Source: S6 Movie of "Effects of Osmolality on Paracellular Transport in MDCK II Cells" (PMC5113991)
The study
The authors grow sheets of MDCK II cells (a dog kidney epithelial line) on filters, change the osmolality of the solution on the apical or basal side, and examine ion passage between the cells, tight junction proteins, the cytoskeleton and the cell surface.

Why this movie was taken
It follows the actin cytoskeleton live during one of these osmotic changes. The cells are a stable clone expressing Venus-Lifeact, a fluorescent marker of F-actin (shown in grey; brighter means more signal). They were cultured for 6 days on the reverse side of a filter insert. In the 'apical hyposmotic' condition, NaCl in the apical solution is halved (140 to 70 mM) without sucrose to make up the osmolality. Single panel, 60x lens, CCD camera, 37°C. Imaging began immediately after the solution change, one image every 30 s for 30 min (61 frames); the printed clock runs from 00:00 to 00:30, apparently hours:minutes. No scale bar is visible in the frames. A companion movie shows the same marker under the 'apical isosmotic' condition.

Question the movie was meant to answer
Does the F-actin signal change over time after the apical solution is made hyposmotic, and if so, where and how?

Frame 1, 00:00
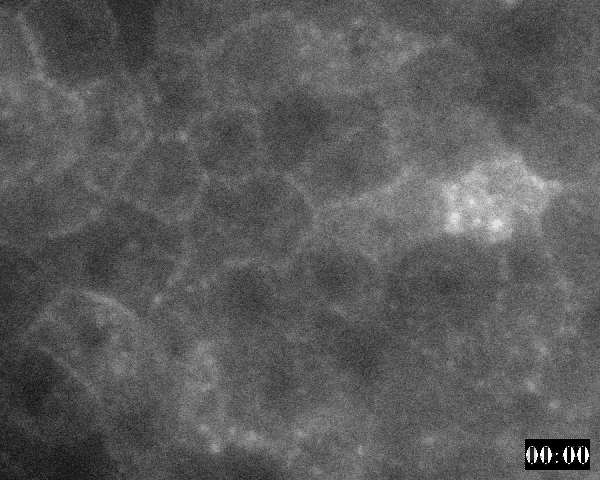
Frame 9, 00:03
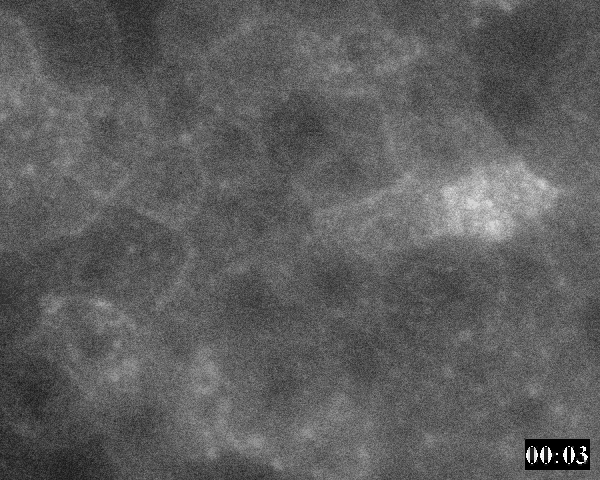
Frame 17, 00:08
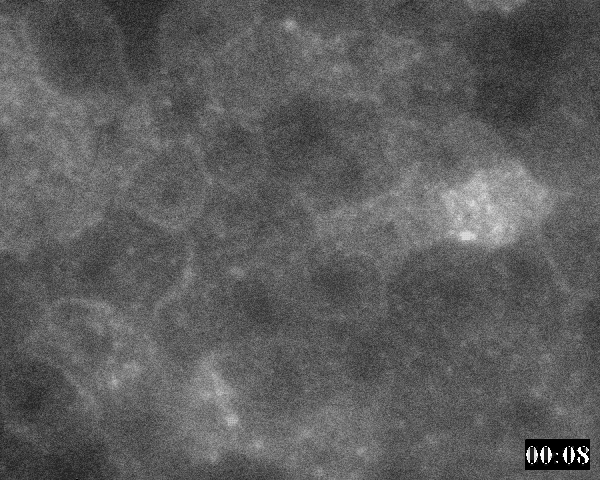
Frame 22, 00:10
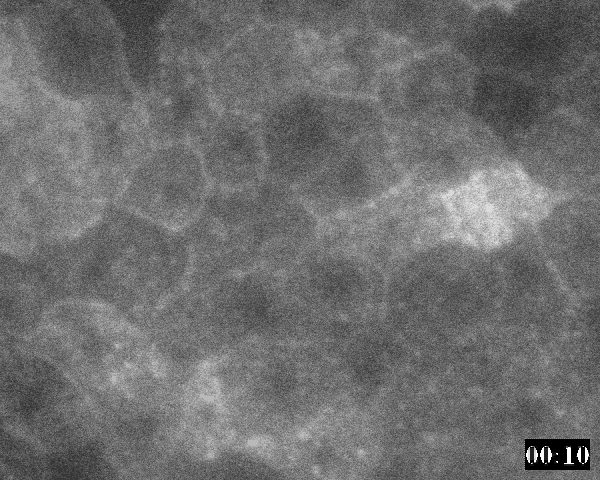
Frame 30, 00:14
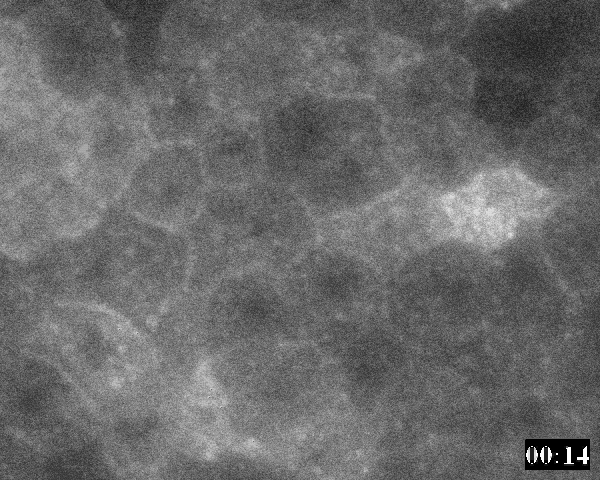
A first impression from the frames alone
A contact opens into an F-actin ring, peaks, then collapses to a streak with a terminal spot. Seen: a small hollow F-actin ring is present at about 5 min, is larger and brighter at 6-7 min, and is a short streak with a bright spot by 8 min. Known: blebs elsewhere acquire a cortex and retract over 1-2 minutes [PMC4632591]. Inference: apical dilution drives water toward the saltier basal side, so pressure may bulge the membrane at a contact, which then gains an actin cortex and is pulled back. A paracellular pocket, or an actin-lined cup taking up membrane, would look the same. Its likeness to the companion movies' claudin-2-poor, Lifeact-rich circles suggests a local gap in the junction strand network that is closed by actin.

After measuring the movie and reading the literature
Actin bubble at a cell border, already reported
When the fluid above a kidney cell sheet was diluted, one actin-rimmed bubble swelled at a cell border and shrank to a bright dot within about four minutes, an example of bubbles the source paper already describes.

The mechanism cannot be tested here: there is no membrane or fluid dye, z-stack, two-colour movie or inhibitor. What can be shown is a shape sequence in one event, and how often parts of it recur.

After apical dilution, water should be drawn towards the saltier basal side (inference). At one cell border an actin ring is faint at frame 11, clear at 12-13, largest at 14-16, and a streak with a spot at 17-18. Its area rises from 70 to 1,035 pixels and falls to 434. The spot matches the ring's peak brightness, but summed excess drops from 396 to 176, so some actin is lost or leaves the focal plane. The hollow is shallow. Drift, repeated frames and whole-field focus jumps do not explain it.

The same detector finds 18 transients here, 27 in the second hyposmotic Lifeact movie and none in the one isosmotic movie. That control would catch an event this strong (8 of 8 transplants) but not weaker ones reliably (4 of 8 at half strength).

Counting all 45 transients narrows the claim. Only 2 have a hollow above one noise SD, 5 above half. Nine shrink while staying bright after peak area, against 2 before it (p = 0.07). Peak brightness follows peak area in 15, coincides in 25 and precedes it in 5 (p = 0.04, optimistic because sites repeat). So ring-to-spot is a minority form, with a weak direction in time.

The source paper already reports circles at contacts, low in claudin-2 and high in Lifeact, that grow and vanish within minutes, and calls them bleb-like. Its electron micrographs show hollow blebs beside tight junctions. Protrusions are absent in claudin-2 knockout cells, return on rescue, and are gone 10 minutes after the gradient is removed. None is marked in claudin-2-expressing MDCK I cells, so claudin-2 may not be enough. The passages read do not describe the final streak and spot.

The first reader's bulge and retraction is thus well supported as a reading, and its order resembles ordinary blebs, though retraction by myosin is untested and passive deflation fits. 'A contact opens' and 'a strand gap closed by actin' are not shown; strands sometimes run over the blebs. Local height change also remains possible, since cell tops dome under this treatment.

The open question is whether the hollow holds extracellular fluid, as the clear interiors in a check would suit (compare), or cytosol. A fluid-phase dye with Lifeact in z-stacks would decide. Overall this is a clear example of a reported phenomenon, with a small undescribed detail at its end.

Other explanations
1. Fluid pocket or blister with an actin-bearing cytoplasmic wall (inverse-bleb geometry), rather than a cytosol-filled bleb: about 40%, a sub-form of the best explanation. For: EM shows an electron-lucent interior inside a dense wall, and one pocket on the junction line. Against: the Lifeact core is brighter than the surroundings, although widefield blur could fill it; fixed images at 30 min cannot be matched to this event.
2. Local strand gap closed by actin (first reader): about 8%. For: claudin-2-poor discs. Against: strands are occasionally seen on the blebs; a bleb beside the border could displace claudin-2 signal without a gap. No leak marker, no two-colour movie.
3. Macropinocytic or actin-lined cup: about 7%. For: same shape sequence. Against: junctional site, dependence of the fixed-cell structures on gradient and claudin-2. No uptake dye.
4. Fold or microvillar cluster crossing focus: about 5%. Against: no whole-field focus change, none in S4. Local height change is not excluded; cell tops bulge under this treatment (S3 Fig), which makes local focus effects plausible.
5. Noise, compression or drift: below 1%.

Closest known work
PMC5113991 (source, opened): same cells, marker, treatment, circular structures, lifetime and bleb reading. Left as new: only the description of the final streak-and-spot in one event, and a weak asymmetry in 9 versus 2 of 45 transients.
PMC4632591 (opened): bleb expansion 10-30 s, cortex reforms, retraction over 1-2 min, thought to use myosin. Same order; here growth is slower (about 2 min) and actin is already in the small ring, though 30 s sampling could miss an actin-free start.
PMC9944300 (opened): model of inverse blebs and giant vacuoles; pressure inflates an inward pocket that gains a contractile actin shell. Similar possible geometry; different cells and pressure source.
PMC2064524: tried, not available.

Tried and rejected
Noise, whole-field focus jump, drift, repeated frames: rejected. S4 blindness to events this strong: rejected (8/8); to weaker ones: not rejected (4/8, 0/8). All in-plane actin condensing into the spot: not supported, integrated excess halves. A ring as the usual form: not supported (2 to 5 of 45); the automatic hollow test is conservative, needing all eight rim sectors above core. Ring-to-spot as the usual ending: not supported (9 of 45). An earlier hand-picked set of 12 gave later 7, same 4, earlier 1; the full set of 45 replaces it. Micron calibration from Fig 5C: not achieved. First alignment script failed, rerun in a check. Eight searches found no other live report; older toad-bladder blister and Rho-flare work, recalled from memory, was not retrieved and carries no weight.

